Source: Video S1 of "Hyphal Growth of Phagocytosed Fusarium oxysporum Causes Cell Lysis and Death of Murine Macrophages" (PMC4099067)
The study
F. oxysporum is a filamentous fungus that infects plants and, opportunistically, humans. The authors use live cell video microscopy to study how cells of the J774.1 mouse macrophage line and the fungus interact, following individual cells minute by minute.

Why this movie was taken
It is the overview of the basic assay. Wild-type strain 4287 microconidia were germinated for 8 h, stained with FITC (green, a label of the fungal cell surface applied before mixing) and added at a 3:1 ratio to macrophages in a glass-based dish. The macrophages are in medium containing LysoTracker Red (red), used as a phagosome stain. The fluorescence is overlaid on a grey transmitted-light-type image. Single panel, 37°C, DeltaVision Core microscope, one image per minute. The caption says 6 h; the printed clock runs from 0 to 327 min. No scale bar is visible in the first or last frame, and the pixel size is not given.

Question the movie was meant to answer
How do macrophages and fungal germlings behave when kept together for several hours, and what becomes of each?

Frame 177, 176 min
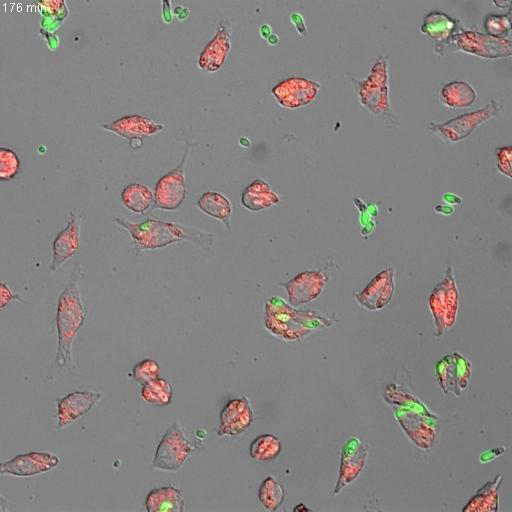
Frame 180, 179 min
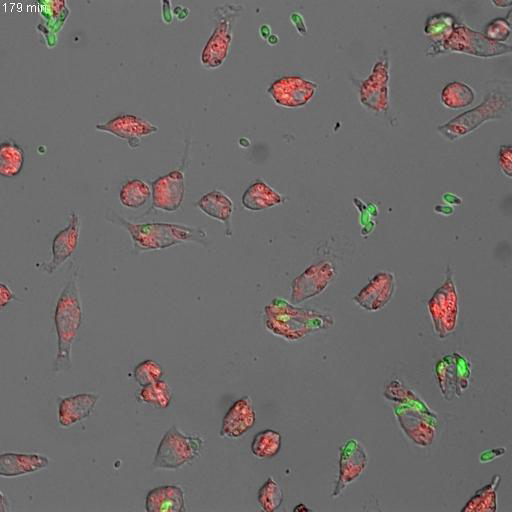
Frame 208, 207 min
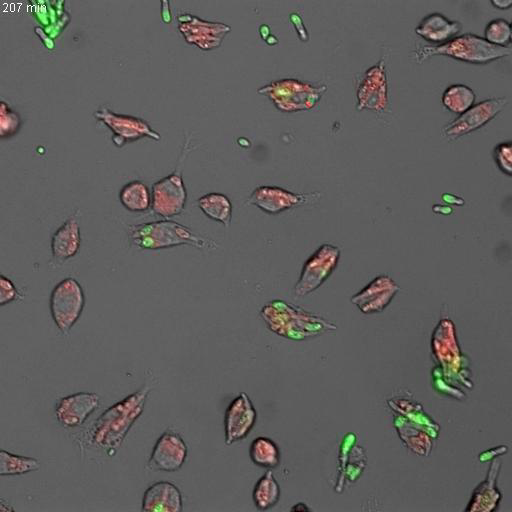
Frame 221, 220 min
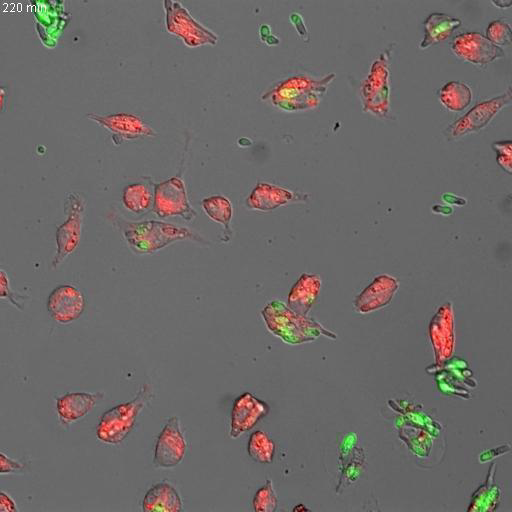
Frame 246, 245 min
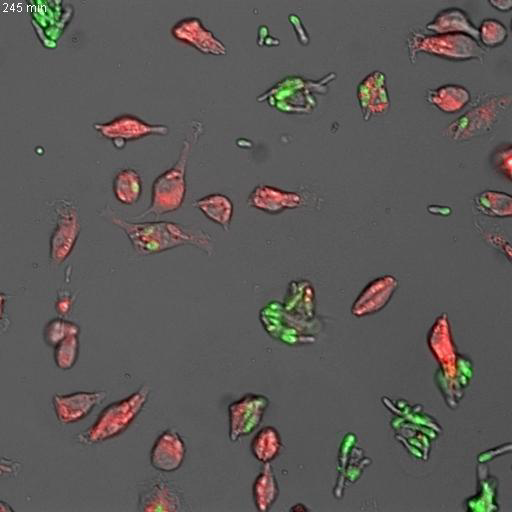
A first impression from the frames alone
Engulfed fungi keep growing, emerge from hosts that still hold LysoTracker, and the hosts then collapse. Seen: unlabelled rods extend beyond several macrophages (right host from about 174 min; upper-centre and crowded central hosts by about 207-214 min) while LysoTracker remains. LysoTracker is then lost and, in several hosts, a pale membrane balloon forms (about 183 min in the right host, 228-233 min centrally, 254-262 min upper right). FITC marks only wall present at staining, so the rods are new growth. Inference: uptake and acidification did not stop polarised growth, and that growth contributes to lysis. The background does not predict this outcome.

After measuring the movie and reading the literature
Swallowed fungus grows out and its host bursts
Fusarium germlings swallowed by mouse macrophages go on growing and push filaments out of hosts that still hold an acid stain, and those hosts then balloon and collapse; this is already the title result of the source paper.

The tests that would settle the cause are absent. There is no killed or growth-arrested fungus, no fungus-free dish, no membrane dye and no calibrated pH. What follows is order of events in seven macrophages chosen because they ballooned: five in this movie, two in S2.

The observation holds. In 4 of 7 hosts an unlabelled rod stands beyond a still-red cell before the pale balloon (right, upper centre, central, triangle). In 3 of 7 the rod is seen to lengthen in that state. Red clearly falls around ballooning in 4 of 7; in the triangular and central cells the loss is partial, and in the lower-right cell it overlaps a whole-field change. S2 is independent and shows ballooning and red loss in 2 of 2 hosts, but rods clearly grown out first in neither. S3 and S4 are crops of this field.

The interpretation is partly supported. Continued growth after uptake is seen; that it causes lysis is inferred. The first reader's rule that unlabelled wall means new intracellular growth is too broad: in S2 a germling already had an unlabelled tube before it was eaten, and the upper-centre pair had short tips. Nor does a red cell show that the fungus itself sat in acid. FITC dimming after uptake, watched in 4 of 7 hosts, is a better hint but uncalibrated.

The finding is the title of the source paper. Its Video S1 caption says so, Figure 1 illustrates it, and Figure 5 plots killing against time and load, with none killed at zero fungi. The other figures, all opened, concern migration, uptake, load and mitosis.

One detail goes a little further. FITC returns in single germlings at least 30 min before the balloon in 5 of 7 hosts. In S2 centre green rises more than fourfold against free fungi while host red hardly changes. The paper ties this return to lysis; a staged phagosome leak is an alternative. Against it, the lower-right germlings followed relight only minutes ahead, one S2 host is ambiguous, and depth movement is not excluded. The nearest paper opened, on Candida, already shows hyphal expansion rupturing and alkalinising phagosomes, so this would be a Fusarium case of a known kind.

Overall: real, repeated in one independent movie, and already published.

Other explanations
1. Programmed host death (e.g. pyroptosis) set off by the fungus. For: pale ballooning. Against: rods come first in 4 of 7. Untested; the authors favour piercing, without a test shown. As contributor 0.3, as sole cause 0.12.

2. Secreted toxin or ammonia. Not tested; I did not count survival of neighbours. Main cause 0.1.

3. Phototoxicity or ageing of the dish. Against: published 0% killed at zero fungi; not counted by me. 0.03.

4. Rods belong to tubes made before uptake or to fungi never fully enclosed. True for S2 lower left and possible in lower right. Cannot explain rods seen to lengthen in 3 of 7 hosts, though full enclosure there is not proved in depth. As full explanation 0.05.

5. Gain, focus or bleaching. Gain and focus changes are real and spoil intensity, not the lengthening shapes; FITC that returns is not bleached. 0.02.

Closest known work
PMC4099067 (source; opened, read): identical finding, same movie. Nothing in the main finding is left as new.

PMC6134096 (Candida albicans, mBio 2018; opened, selected passages): nearest outside paper. Same: hyphae begin in acidic phagosomes, expansion ruptures the membrane and raises pH. Different: other fungus, ratiometric FITC, yeast-locked and dye-leak controls. Left as new would be only the same staging in Fusarium, uncalibrated.

PMC3305454 (Candida, PLoS Pathog 2012; opened, selected passages): same FITC/LysoTracker assay, about migration and uptake.

PMC4363425, PMC3953444, PMC4324242, PMC3430864 (search openings only, not opened): Candida hyphal escape, phagosome pH and maturation, partial engulfment without lysis.

Two Fusarium searches gave no closer case.

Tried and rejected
Raw red and green over time: spoiled by gain jumps. Second green reference: almost no signal. Red against a main-movie neighbour: neighbour signal near zero; it works only in S2. S3 and S4 as replicates: crops. S2 lower-left rod as intracellular growth: withdrawn, tube present before uptake. My earlier statement that lightly loaded neighbours outlive crowded ones: withdrawn, not counted. Not measured: rod growth rate, survival of fungus-free macrophages.

